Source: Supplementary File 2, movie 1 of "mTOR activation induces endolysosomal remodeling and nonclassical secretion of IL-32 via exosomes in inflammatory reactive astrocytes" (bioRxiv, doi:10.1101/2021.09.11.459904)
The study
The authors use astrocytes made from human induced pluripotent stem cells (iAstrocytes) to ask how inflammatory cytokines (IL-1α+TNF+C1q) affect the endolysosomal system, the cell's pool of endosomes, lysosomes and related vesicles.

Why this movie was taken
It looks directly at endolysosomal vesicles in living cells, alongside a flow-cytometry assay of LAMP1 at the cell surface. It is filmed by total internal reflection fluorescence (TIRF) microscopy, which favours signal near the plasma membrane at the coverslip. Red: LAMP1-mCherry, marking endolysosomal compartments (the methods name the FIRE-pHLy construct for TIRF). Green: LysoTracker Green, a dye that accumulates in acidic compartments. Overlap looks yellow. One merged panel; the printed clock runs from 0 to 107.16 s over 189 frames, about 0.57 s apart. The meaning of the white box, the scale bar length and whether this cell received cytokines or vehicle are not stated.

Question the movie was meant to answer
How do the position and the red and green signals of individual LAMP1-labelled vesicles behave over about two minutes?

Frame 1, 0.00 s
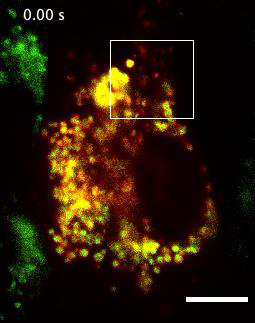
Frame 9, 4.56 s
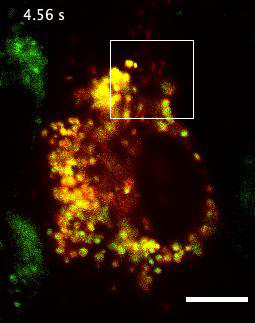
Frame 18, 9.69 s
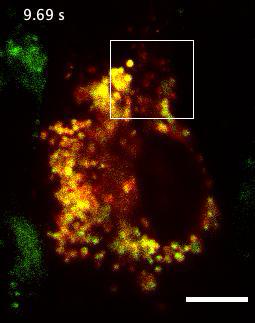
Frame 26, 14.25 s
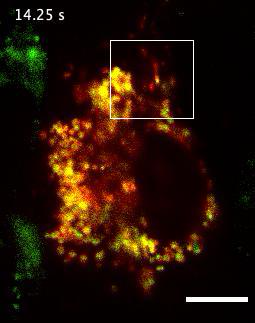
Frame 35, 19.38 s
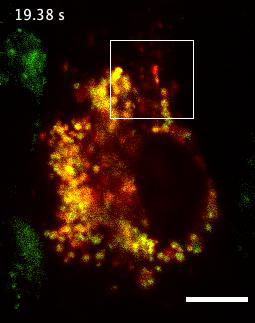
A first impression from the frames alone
Green in the transfected cell may mix LysoTracker with the pH-sensitive teal protein of FIRE-pHLy, with opposite meanings. Established knowledge: FIRE-pHLy carries luminal mTFP1, which is dimmer in acid, as well as mCherry. If blue excitation and the green filter admit mTFP1, alkalinisation would raise that component while LysoTracker falls. Seen: green declines more in construct-negative neighbours than in the transfected cell, as a second green component could produce, although depth and dye loading could too. Inference: a sudden green rise on a LAMP1-rich carrier, such as near 20 s, could be luminal neutralisation rather than acid arrival, reversing the interpretation of the key event. This applies only if the full FIRE-pHLy construct was expressed.

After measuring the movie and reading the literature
Green signal may mix dye and sensor protein
The methods say the filmed cell carried a pH sensor with its own teal glow as well as a green acid dye, so green could have two opposite meanings, but in this one cell no large teal share was detected, and the control that would settle it was not filmed.

The test that would settle this was not filmed: no cell carries the sensor without the dye, and no pH drug was used under TIRF. What follows rests on one sensor cell and two neighbours.

A lysosome here may glow green for two reasons. LysoTracker Green gathers where the lumen is acid; FIRE-pHLy carries a luminal teal protein that brightens when acid is lost. The Results mention only LAMP1-mCherry, but the Methods state that these cells received the full FIRE-pHLy plasmid and were imaged with 488 nm light and a 525/50 filter. The first reader's optical concern is well founded, and the passages read do not address it.

The observation holds: green falls 43% in the sensor cell and 66% and 88% in the neighbours. It is weak evidence for teal, because the neighbours, without construct, differ threefold in what persists. Persistent teal should spare green where LAMP1 is rich. It does not (0.62, 0.60, 0.49, 0.60 by colour quartile), and early red predicts slightly less late green at all nine lags. Late red predicts more; movement or a small pedestal could cause that.

Because teal and cherry are paired one to one, I infer that a neutral red object should show full teal and an acidic one should hold dye. Yet 61 of 335 peripheral puncta detections are nearly green-free. The measured floor suggests teal of at most 0.05-0.1 of red, and an injected signal of that size was detectable. A hidden black level could raise the ceiling to about 0.19; cleaved or bleached teal could void it.

At about 20 s a red carrier leaves a tubule and its green/red ratio rises from 0.14 to 0.39, then falls. That exceeds the inferred ceiling, red stays compact, and the carrier turns back. Against a simple transfer of dye, local green peaks roughly 20% above its earlier level; saturated red hides depth changes. Comparable rises occur in 5 of 40 tracks, and green and red vary together in 36 of 40, although not in the key carrier. The cause of the rise is therefore open, with lumen movement or depth most likely.

The other movie shows the same event, so nothing is replicated. A related LAMP1 sensor is known to become neutral at fusion under TIRF. What remains new is a caution about this movie: with this construct, 'green lost' is not a clean marker of fusion. I judge it a genuine, probably minor confound; reversal of the key event is unlikely (about 8%).

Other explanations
A. Teal is a large part of green and its brightening makes the 20 s rise. For: construct and filters; the construct cell keeps more green than 2 of 2 neighbours; the key carrier's green rises without a measurable red change. Against: 61 nearly green-free detections, flat retention, negative early-red term at 9 of 9 lags, rise above the inferred ceiling, compact red that turns back. About 0.08.
B. Only a small teal pedestal. At 0.1 x mean cell red (52) it gives about 5 of 17.7 late green units, not enough to explain the gap from the neighbours. About 0.7 that some pedestal exists; compatible with the best explanation.
C. Event = dye-filled lumen moving along the tubule, or a depth change. For: green is lower in the tubule before and brightens again at frames 54-55; green and red vary together in 36 of 40 tracks. Against: summing the two zones over rows 50-85, green is 6.3-7.6k in frames 26-32 (the four I summed), 4.6-4.9k in 33-35 and 8.7-9.0k in 37-38, so the peak is roughly 20% above the highest earlier value and simple redistribution is not sufficient; red saturation hides depth. About 0.5.
D. Channels filmed in turn, or colour compression. Offsets of about 1-2 px; affects edges, unlikely over three frames. About 0.1.
E. Expression changes dye handling, or neighbours move out of the TIRF field. Could explain the decline; untestable with 1 construct cell.

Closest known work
Nearest opened: PMC8205096, RpH-LAMP1 with luminal pHluorin and mCherry; under TIRF some LAMP1 organelles become neutral on fusion, and the luminal green protein brightens when neutralised. Same logic; different protein and cells, and no green acid dye in the passages read. What is left as new is only the application: this published movie combines a luminal teal sensor with a green acid dye in one channel.
PMC11312292 (opened): journal version of the source, same reading of the movie.
PMC11698090 (opened): RpH-ILV, used LysoTracker Blue; that this was to avoid overlap is my inference.
PMC7391398 (opened): astrocyte lysosomes with LysoTracker Red; no such mixture found.
PMC5566985 (seen in a check, not opened): organelle pH methods.
Chin et al. 2021, ACS Sensors, the FIRE-pHLy paper (cited by the source; not found in five searches, not read).

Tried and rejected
Late-red regression as proof of teal: rejected because movement also gives a positive term, but it is kept as evidence against my reading. First carrier ratios up to 0.74 averaged saturated red; replaced by unsaturated pixels. My first draft said event green only returned to its earlier level; that used a box with other vesicles, and the narrower zones show an excess, so the claim is withdrawn. Noise-based black level is only a range, as the fits disagree and compression alters noise. Whole-cell puncta ratios are dominated by dye-loaded vesicles. Red-green covariation does not separate depth from content and is affected by choosing tracks on red.

